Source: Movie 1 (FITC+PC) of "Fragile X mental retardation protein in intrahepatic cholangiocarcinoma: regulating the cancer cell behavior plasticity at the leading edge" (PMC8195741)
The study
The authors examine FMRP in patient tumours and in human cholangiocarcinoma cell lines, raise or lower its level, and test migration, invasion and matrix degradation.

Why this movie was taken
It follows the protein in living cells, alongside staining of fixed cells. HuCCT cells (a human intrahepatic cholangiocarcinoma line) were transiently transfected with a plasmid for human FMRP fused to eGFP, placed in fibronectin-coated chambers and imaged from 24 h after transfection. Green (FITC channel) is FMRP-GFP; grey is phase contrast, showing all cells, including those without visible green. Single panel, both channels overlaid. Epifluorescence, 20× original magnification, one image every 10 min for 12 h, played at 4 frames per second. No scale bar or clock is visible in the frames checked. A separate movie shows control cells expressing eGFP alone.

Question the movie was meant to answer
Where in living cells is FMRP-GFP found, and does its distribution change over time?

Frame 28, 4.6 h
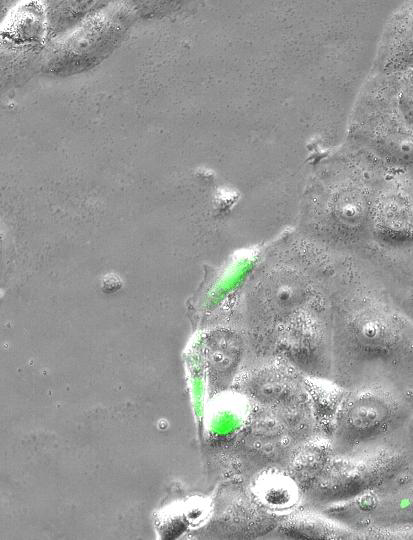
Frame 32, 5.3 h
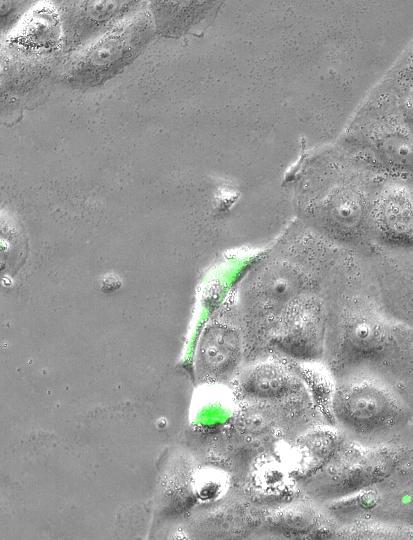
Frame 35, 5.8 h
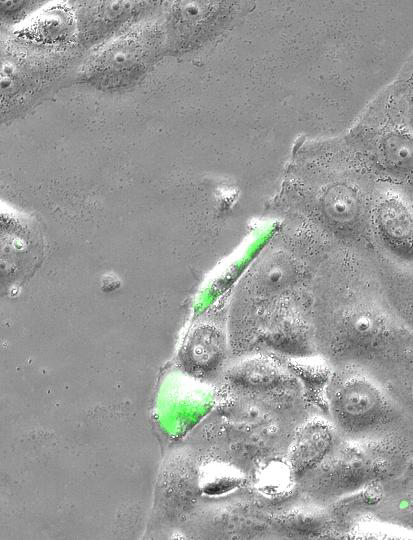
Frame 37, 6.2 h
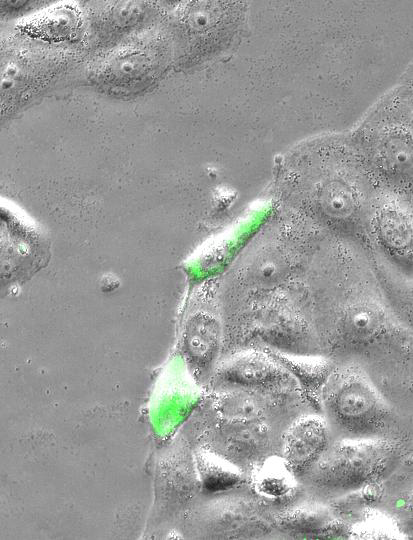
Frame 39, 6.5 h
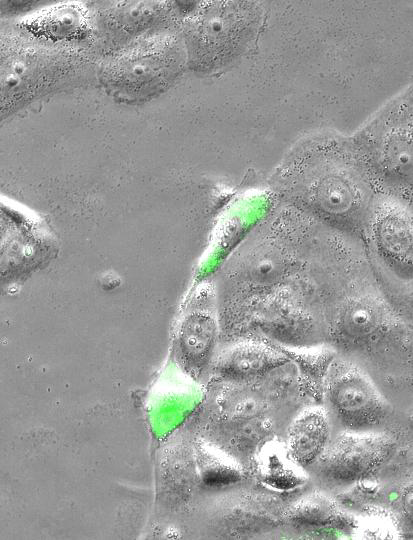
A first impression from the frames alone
The rounded FMRP-GFP cell respreads just as the migrating cell's rear clears the margin beside it. The rounded cell stays unspread for about 5 h while the migrating cell's rear or tail runs along its open side. At 5.1 h the rear is still just above it. At 5.3 h the rear has moved past, and at 5.5 h a broad lamella appears on the newly exposed side, with the body following by 5.8 h. The notes describe the rear retraction and the respreading separately. The timing suggests that access to free fibronectin, or release from lateral pressure, triggered re-adhesion, so the cell may have been spatially excluded instead of intrinsically sick. From other work, cell spreading needs free matrix for integrin engagement. This is one event and coincidence is possible.

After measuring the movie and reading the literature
Balled-up cell spreads as its neighbour leaves
One balled-up cancer cell at the edge of a colony put out a flat sheet of membrane onto bare surface within about half an hour of a neighbour's tail peeling away, but it was already growing and shifting beforehand, and two rounded cells deep inside colonies flattened without any open space, so the departure is not shown to be the trigger.

Whether the neighbour's departure triggered respreading cannot be told: there is 1 event, no adhesion marker and no perturbation, and the one partial test available went against departure as a requirement. Of 4 rounded cells followed as they flattened, only the focal one had a neighbour leaving from beside it; 2 flattened inside closed sheets (Movie 1 interior cell; Movie 2).

The event itself is real. A bright FMRP-GFP cell, rounded at the edge of an island, puts out a broad lamella at 5.5 h, one frame after the tail of a migrating FMRP-GFP cell clears its side. The tail peels upwards in steps: below the cell at frame 28, beside its middle at 30, at its top corner at 31, just above it at 32. At 33 a thin sheet covers the freed upper-left ground, in phase and faintly in GFP. Pixel change there goes from at most 0.10 in the five frames before to 0.285 and then 0.69; the body grows from 1691 to 2467 px in two frames. Drift does not explain it.

Several measurements weaken the trigger story. Close apposition lasted about an hour, not five: in frames 15-22 an unlabelled cell's edge and a gap lay between the two. The rounded cell was already changing: it had blebbed for about an hour, enlarged from 1080 to 1719 px between frames 17 and 30, and slid towards the margin as the tail left. Open ground was not sufficient for full spreading: the cell stayed raised for about five hours at the free edge, then flattened again at frames 67-69 with nobody leaving.

One comparison favours a role for open space: of two daughters of an unlabelled cell, the one at the margin spread within about an hour, the inner one stayed compact. My reading, an inference for this one cell, is that vacated ground steered and perhaps timed the first lamella of a cell already recovering.

The paper uses this movie only for FMRP granules at the leading edge. Fig. 3c shows the rounded and later the angular cell without comment, skipping the respreading; Supplementary Figs 5-7 do not show it. That free space alone starts edge-cell movement is established for epithelial sheets (PMC3167843). What is left is a single rounded cell beside a neighbour that left by itself: a small new case of a known behaviour, with no demonstrated link to FMRP.

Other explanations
1. Departure as the strict trigger (first reader): about 12%. For: lag of at most 20-30 min, side-specific lamella. Against: growth and shift beforehand, 3 of 4 respreadings without it, one event picked after viewing.
2. Purely intrinsic recovery with coincidental timing (end of a rounding and blebbing episode, failed or delayed mitosis, transfection stress): about 22%. For: bleb, round, spread sequence; the Movie 1 interior cell also blebs and then flattens with no space; second flattening; vacuoles at f34-40. Against: lamella confined to the freed side. No division of the focal cell seen; its nucleus is not resolvable because GFP is saturated (max 255).
3. Reverse or shared cause (the rounded cell pushes the tail away, or margin tension moves both, or the daughter spreading from below at f30-34 contributes): about 5%. For: the rounded cell moves left while the tail peels. Against: the migrating cell was already travelling up the margin.
4. Imaging artefact: under 1%. Drift is small and the change is seen in phase and FITC.

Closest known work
Nearest opened: PMC3167843 (passages): damage-free removal of neighbours from an epithelial sheet; free space alone is sufficient to induce movement, mostly limited to the leading edge. Same: exposed surface at a margin starts protrusion. Differs: whole sheets of flat cells and imposed denudation. What is left as new: one rounded cell and a neighbour that left by itself, n = 1.
PMC7614879 (opened, passages): dynamics of post-mitotic respreading, guided by retraction fibres. Same: rounded cell respreading. Differs: mitotic exit, no neighbour departure.
PMC10104879 (not opened, abstract): mitotic cells bind matrix but cannot reinforce adhesion, so do not spread; a cell-cycle rival.
PMC10165398 (not opened, abstract): interphase rounding after partial adhesion loss.
PMC4266671 (not opened, abstract): melanoma cells intercalate into an endothelial monolayer and flatten; other cells and route.
Searches on vacated-space protrusion and reintegration of rounded cells gave no closer match, within title and abstract matching in open PMC.

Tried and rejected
Drift or splice artefact: rejected. Single-row edge tracing was noisy because of floating particles and halo; used only for rough edge position. The phase/green mask merges with the migrating cell in f21, f23 and f25-29, so those areas are not used. FITC area before f30 is confounded by changing brightness and is supportive only. Movie 3's raised eGFP cell at the margin flattens at about f47-50 with no clear flanking departure; it is domed, not rounded, so not counted. The compact body in Movie 2 (f26-71) never spreads and looks dead; not counted. Cells clumped in Movie 2 f4-f28 overlap too much to score. The two interior cells may be at another cell-cycle stage, so they are imperfect controls. No probability of coincidence is given, because the event was chosen after viewing.

